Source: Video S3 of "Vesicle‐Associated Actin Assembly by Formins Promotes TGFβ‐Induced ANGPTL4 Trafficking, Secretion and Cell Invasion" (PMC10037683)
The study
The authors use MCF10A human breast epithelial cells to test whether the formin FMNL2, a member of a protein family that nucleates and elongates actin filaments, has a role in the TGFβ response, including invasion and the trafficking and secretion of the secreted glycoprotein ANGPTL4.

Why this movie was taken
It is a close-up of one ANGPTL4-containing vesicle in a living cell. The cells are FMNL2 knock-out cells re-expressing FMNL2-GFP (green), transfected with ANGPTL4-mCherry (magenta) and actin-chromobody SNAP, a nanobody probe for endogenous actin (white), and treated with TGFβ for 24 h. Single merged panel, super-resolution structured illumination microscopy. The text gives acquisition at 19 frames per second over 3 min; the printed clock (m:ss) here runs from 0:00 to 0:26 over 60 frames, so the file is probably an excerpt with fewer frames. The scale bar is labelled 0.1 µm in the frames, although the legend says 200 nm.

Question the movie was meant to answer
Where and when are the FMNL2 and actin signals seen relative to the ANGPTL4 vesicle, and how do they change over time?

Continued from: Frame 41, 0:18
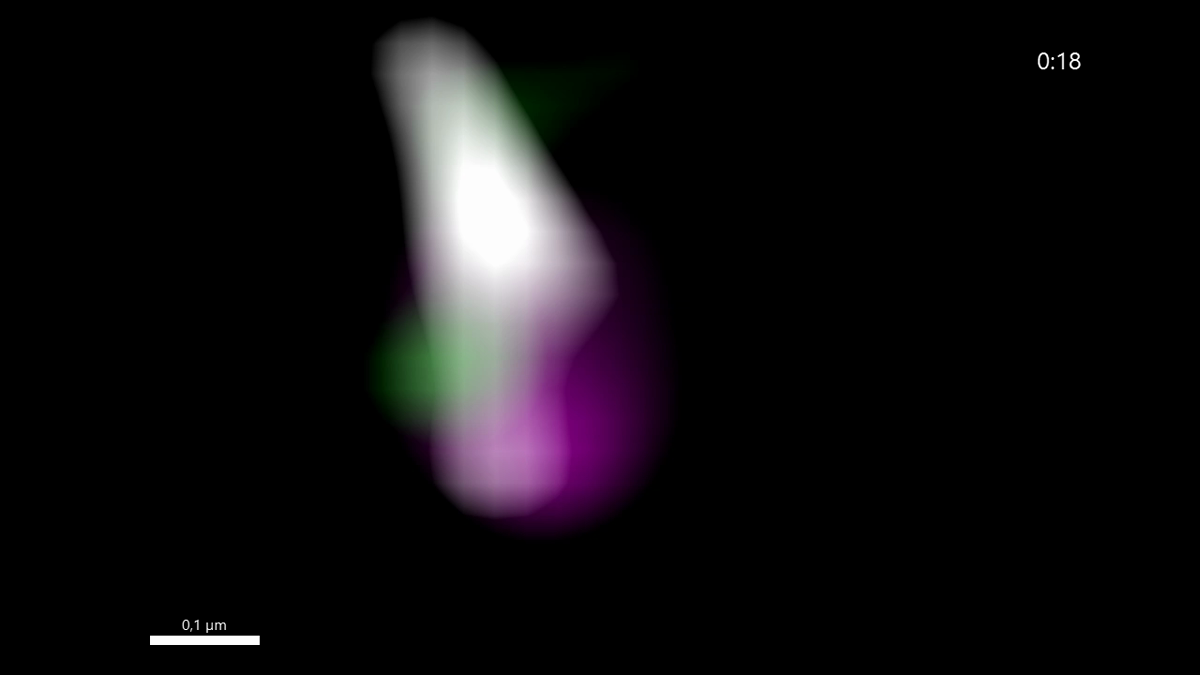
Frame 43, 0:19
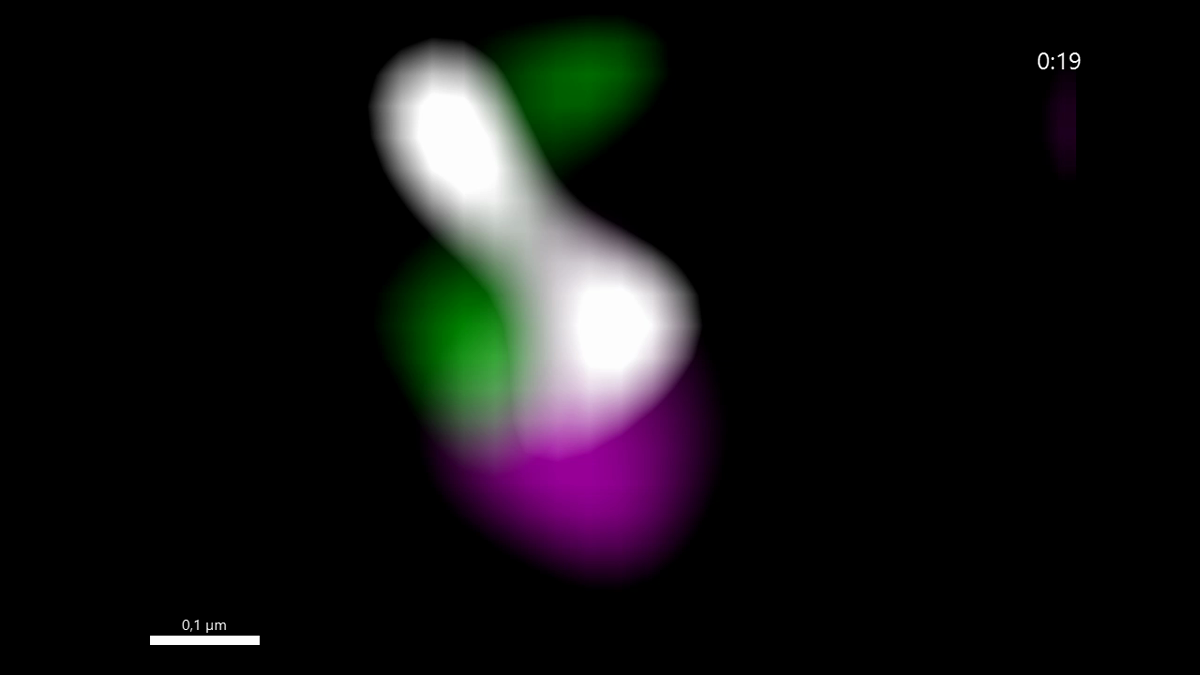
Actin now splits from one central focus into two, one in the outer arm beyond the ANGPTL4 vesicle and one on the vesicle's flank away from FMNL2, while FMNL2 loads at two sites beside the strand. The outer arm brightens first; the flank focus follows as the strand's inner tip withdraws about 0.05 µm, leaving a thinner neck. Redistribution or bundling of existing filaments fits this as well as new assembly.

The vesicle-edge FMNL2 patch strengthens and spreads along the neck, and the faint outer streak becomes a clear patch, so that streak was probably real. At the outer site, FMNL2 and actin rise together on an arm already present, and the flank focus forms about 0.13 µm from FMNL2. Neither shows FMNL2 leading; both patches lie alongside the strand rather than at its tips.

ANGPTL4 shifts about 0.05 µm along the strand's axis, away from the outer arm and mostly sideways to the flank focus. A push transmitted down the strand is possible, but a push from the flank focus is not supported, and vesicle rotation could contribute. ANGPTL4 also looks brighter, partly through uncovering, with no sign of release.

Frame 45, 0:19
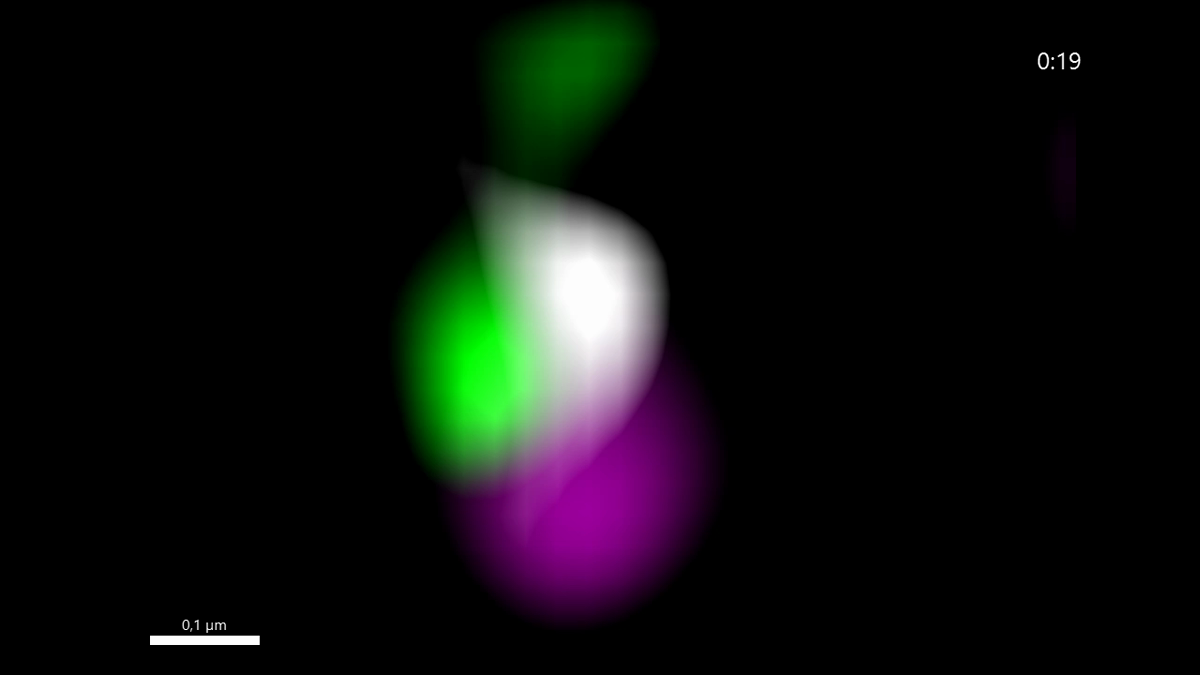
The outer actin arm is lost while FMNL2 loads heavily at the ANGPTL4 vesicle's edge. The arm dims along nearly its whole length before disappearing, which fits severing, unbundling or loss of focus better than shortening from the tip. The flank actin first swells toward the neck, then shrinks, so some arm filaments may have collapsed into it, but visible actin falls overall.

The outer FMNL2 patch outlasts the arm, again showing that FMNL2 does not need dense visible actin to stay, nor by itself maintain it. The edge patch brightens before a faint actin tongue advances alongside it across the vesicle, by about 0.1 µm in under half a second. That rate, about 0.2 µm/s, is plausible for formin-driven elongation, but sliding remains possible.

ANGPTL4 drifts about 0.05 µm farther away from the remaining actin and along the same line as before, even though the outer arm has gone and the flank focus is shrinking. This weakens the earlier push idea: slackening of a tether or vesicle rotation fits too. Release is not evident.

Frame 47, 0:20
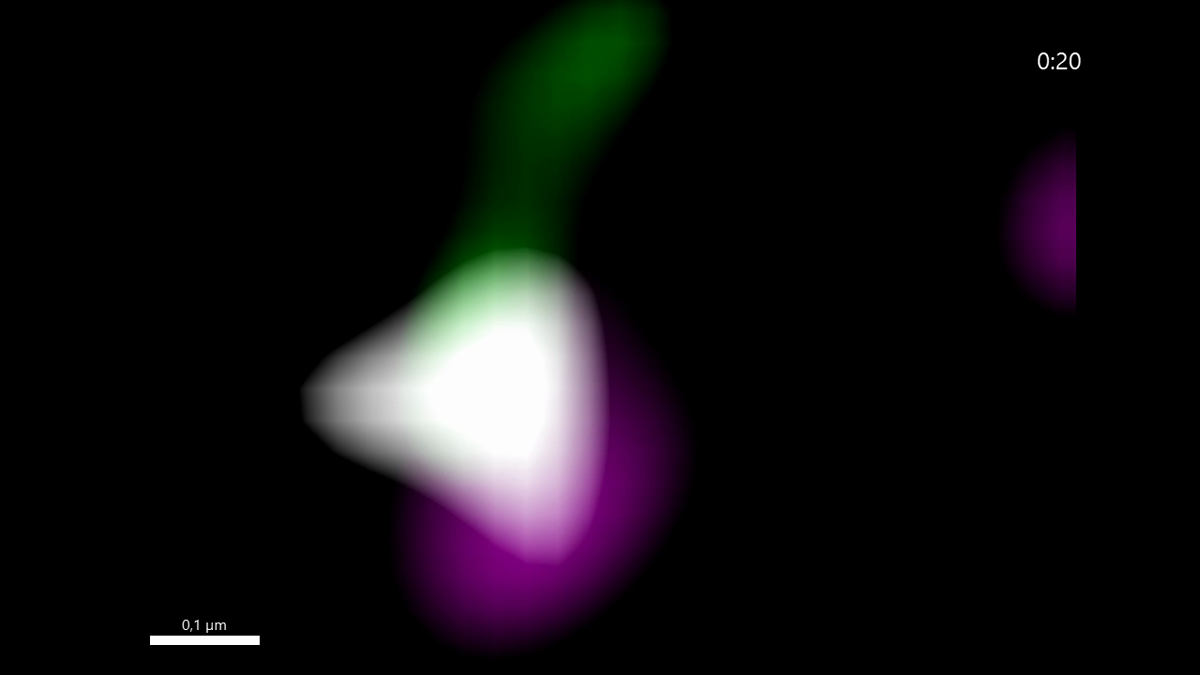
Actin now bursts through the heavily loaded FMNL2 patch at the ANGPTL4 vesicle's edge. First the flank actin narrows while its tongue creeps about 0.05 µm farther over the vesicle. In under half a second a saturated wedge then replaces both, centred where FMNL2 had been strongest. FMNL2 again leads dense actin, as in the 0:16 burst and as expected of a formin that seeds filaments locally, though the flank focus empties as the wedge fills, so some filaments may have swung across.

A new arm reaches about 0.15 µm outward. A faint actin speck lay near its future tip beforehand, so joining an existing filament is as likely as growth from FMNL2.

FMNL2 fades from the patch's outer margin, suggesting release or relocation, but saturated actin hides its core. A dim FMNL2 streak links the remainder to the outer site, perhaps along a membrane tubule.

ANGPTL4 shifts slightly toward the FMNL2 side, starting before the burst, without clear release. A second ANGPTL4 carrier about 0.5 µm away, faint at the edge of view since 0:19, brightens as it moves in.

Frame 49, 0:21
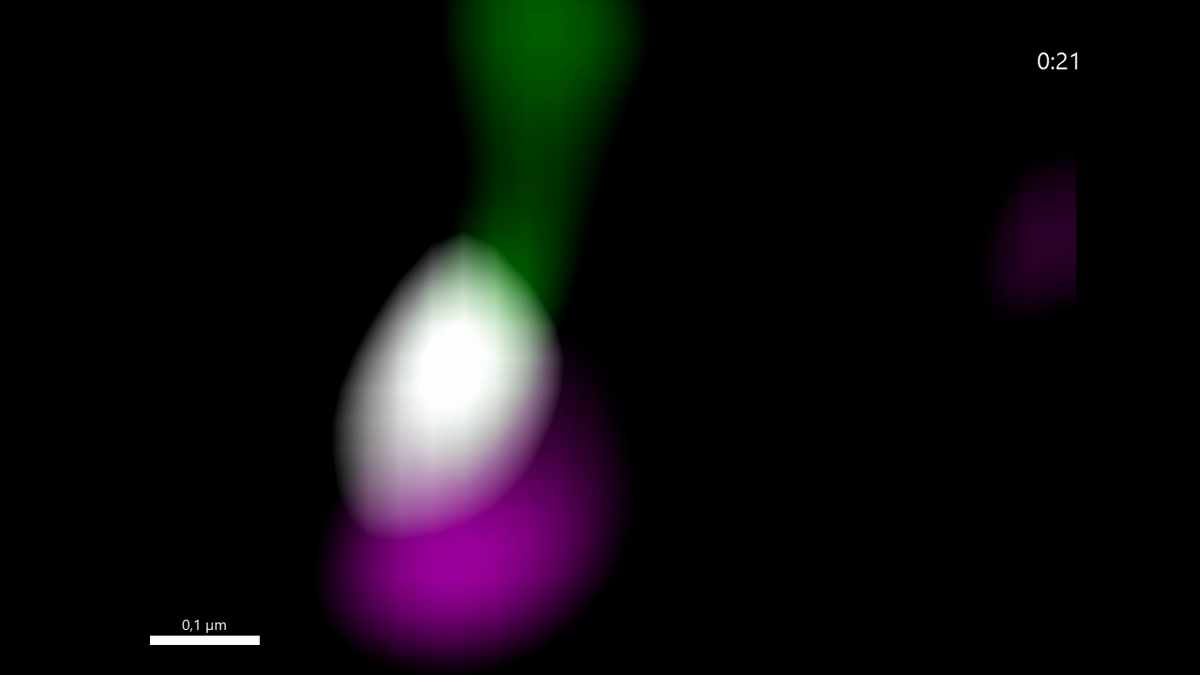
Actin now condenses after the burst, drawing in both its outer arm and its tongue over the ANGPTL4 vesicle. The arm collapses first, in under half a second, into a rounded mass with a broad saturated core. That core then shrinks as the mass becomes an oval about 0.3 µm long, slanting along the vesicle's arm side. Contraction or bundling fits the first step and net disassembly the second, though swivelling or focus change could contribute.

FMNL2 strengthens along its streak as the arm collapses, then dims mid-streak as signal broadens at the outer end. This could be outward movement along a tubule or exchange at each site; no dense actin follows along the streak yet. FMNL2 still touches the actin, but at its opposite shoulder, so the contact is not fixed.

ANGPTL4 shifts about 0.06 µm toward the former arm side, and actin moves the same way. Their joint movement favours a tether or pull over a push, though a shared membrane could carry both. ANGPTL4 brightens, partly through uncovering, without evident release.

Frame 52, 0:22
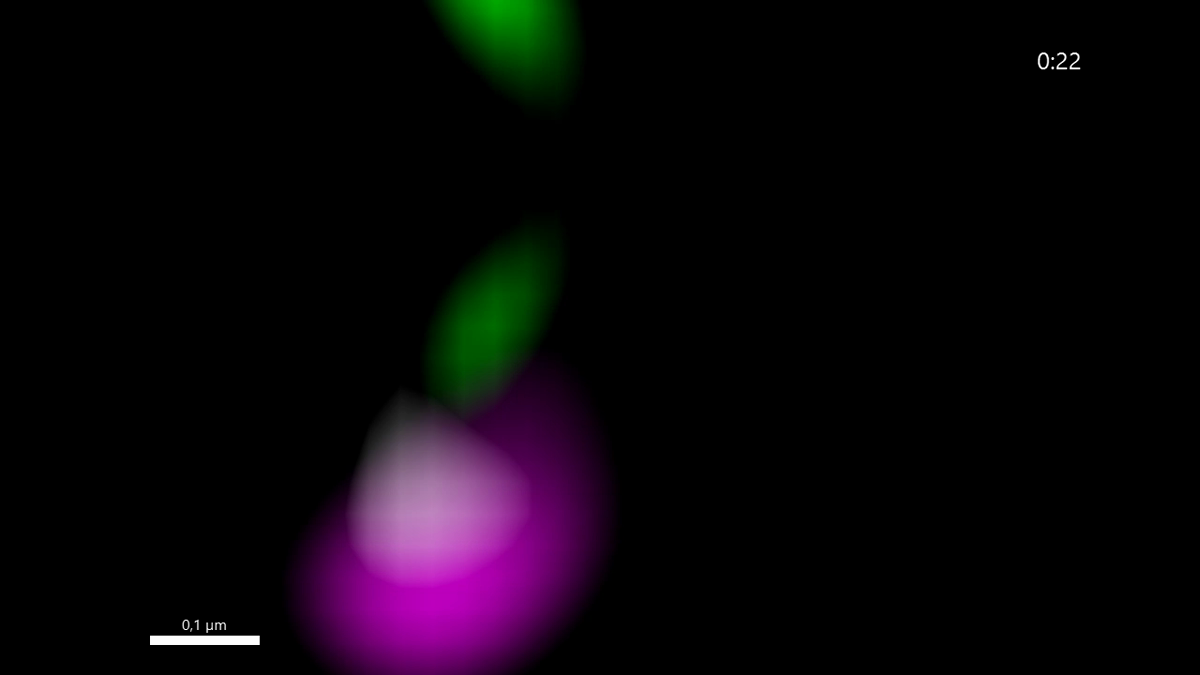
Actin first densifies on the ANGPTL4 vesicle, then is rapidly lost from its FMNL2-side half as the FMNL2 streak splits. The oval gains a larger saturated core, so the earlier disassembly briefly reverses. It then dims while stretching from about 0.27 to 0.33 µm, which suggests spreading or sliding of existing filaments more than net growth. In under half a second its outer end draws back by about 0.16 µm while the inner end stays, leaving a faint wedge. Severing, depolymerization or focus change could produce this one-sided loss.

FMNL2 remains as a compact patch where actin withdrew, partly unmasked, so again it outlasts dense actin. Its mid-streak necks and then vanishes as the outer site brightens. A membrane tubule might have pinched, but redistribution to two sites fits equally.

ANGPTL4 drifts about 0.04 µm away from FMNL2, starting before the stretch and continuing during actin loss, so a push is not shown. It brightens as it is uncovered, without evident release.

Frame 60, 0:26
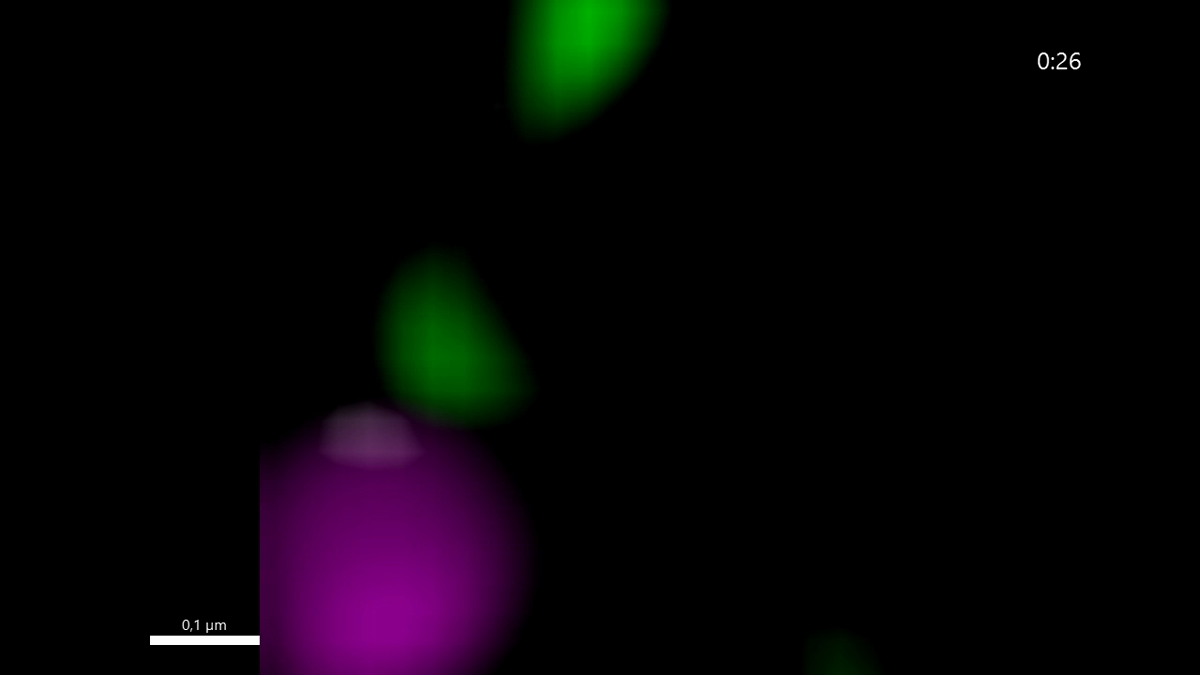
FMNL2 now reloads at the ANGPTL4 vesicle, and actin partly recovers beside it before being lost from the cargo. At 0:23 FMNL2 at the vesicle's edge almost vanishes while dimmed actin persists, so neither reliably outlasts the other. Within half a second both return together, with neither leading, and actin stays far weaker than in the earlier bursts. By 0:25 it narrows into a wedge reaching about 0.05 µm farther into the brightening FMNL2 patch. This fits local elongation, or filaments drawn toward FMNL2.

At 0:25 a second actin streak appears beyond FMNL2, shifts, and strengthens as the vesicle's actin disappears. By the last frame it too is gone, and a faint cap returns beside FMNL2. Filaments may have slid outward, but disassembly with separate assembly fits as well.

The outer FMNL2 site fades as the vesicle-edge pool peaks, then returns, but it sits at the edge of view and may simply have moved out and back, so it settles neither exchange nor the earlier pinching idea. In the last second ANGPTL4 shifts about 0.07 µm sideways while the peak of the FMNL2 patch moves only about 0.02 µm, so the two are not rigidly linked. ANGPTL4 becomes dimmer and rounder as actin clears; defocus or rotation is likelier than secretion, since the carrier remains.

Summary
FMNL2 stays at or near one ANGPTL4 carrier, in patches that shift, split and reload, while actin repeatedly builds and collapses on the vesicle. As a formin, FMNL2 is expected to nucleate or elongate filaments at membranes.

At 0:00 FMNL2 touches one edge of the vesicle with almost no actin. Actin fills the cleft between them by 0:03, spans the vesicle by 0:04 and is dense from 0:05 to 0:08, when little FMNL2 is visible. FMNL2 caps the opposite end at 0:05, and by 0:09 the remaining actin is gathered beside FMNL2 there. Actin bridges two FMNL2 sites at 0:11 while a third, weak FMNL2 patch lies on the vesicle's flank; by 0:13 actin has collapsed onto that flank. Further bursts follow FMNL2 loading at 0:16 and 0:20, and actin is also abundant at 0:18. At 0:22–0:25 actin is remodelled and then lost from the vesicle, and at 0:26 only a faint cap remains beside FMNL2.

The carrier persists throughout, with no evident release: it dims toward 0:16 but brightens again by 0:24. Its many small shifts leave it roughly 0.4 µm from its start, without a consistent push. Probably the actin transiently holds, encloses or repositions the vesicle.

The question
Partly answered. FMNL2 contacts the vesicle in patches rather than coating it, and actin forms next to or through FMNL2 and across the vesicle. FMNL2 precedes dense actin at 0:00–0:03, on the flank at 0:11–0:13, at 0:15–0:16 and at 0:19–0:20. The order is not fixed: actin is already dense at the far end before FMNL2 becomes clear there at 0:09, actin appears before FMNL2 at the near end around 0:09, both rise together at the outer site near 0:19, and at 0:23 dim actin persists when FMNL2 nearly vanishes and the two then return together.

The movie shows repeated, changing proximity in one vesicle. It does not show binding, that FMNL2 makes this actin, or that actin drives transport or secretion. Focus changes, saturation, overlapping signals and one frame every 0.4 to 0.5 s limit the reading. If the legend's bar is right rather than the printed one, all distances and speeds double.

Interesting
1. Visible actin rises and falls repeatedly: it is high at about 0:05–0:08, 0:16–0:19 and 0:20–0:22, and low near 0:12, 0:20 and from 0:22 on. This could reflect cycles of formin activation and filament turnover. Confidence is moderate for the repetition, low for any true period. Test: measure many vesicles in 3D, with a formin inhibitor or actin-binding-deficient FMNL2.

2. FMNL2 persists without dense visible actin, as along its streak at 0:15 and beside the vesicle at 0:22. It may be membrane-anchored and switched on locally, for example by Cdc42, which in other cells helps bring FMNL2 to the Golgi and vesicles together with its myristoyl group [PMC5575334]. Confidence is moderate, since sparse filaments could escape the chromobody. Test: image a Cdc42 activity sensor alongside FMNL2, and compare a myristoylation-deficient mutant.

3. FMNL2 forms streaks reaching beyond the vesicle (0:15, 0:20), later separated into patches. They could mark a membrane tubule or a neighbouring organelle. Confidence is low. Test: add a membrane marker, or use correlative electron microscopy.

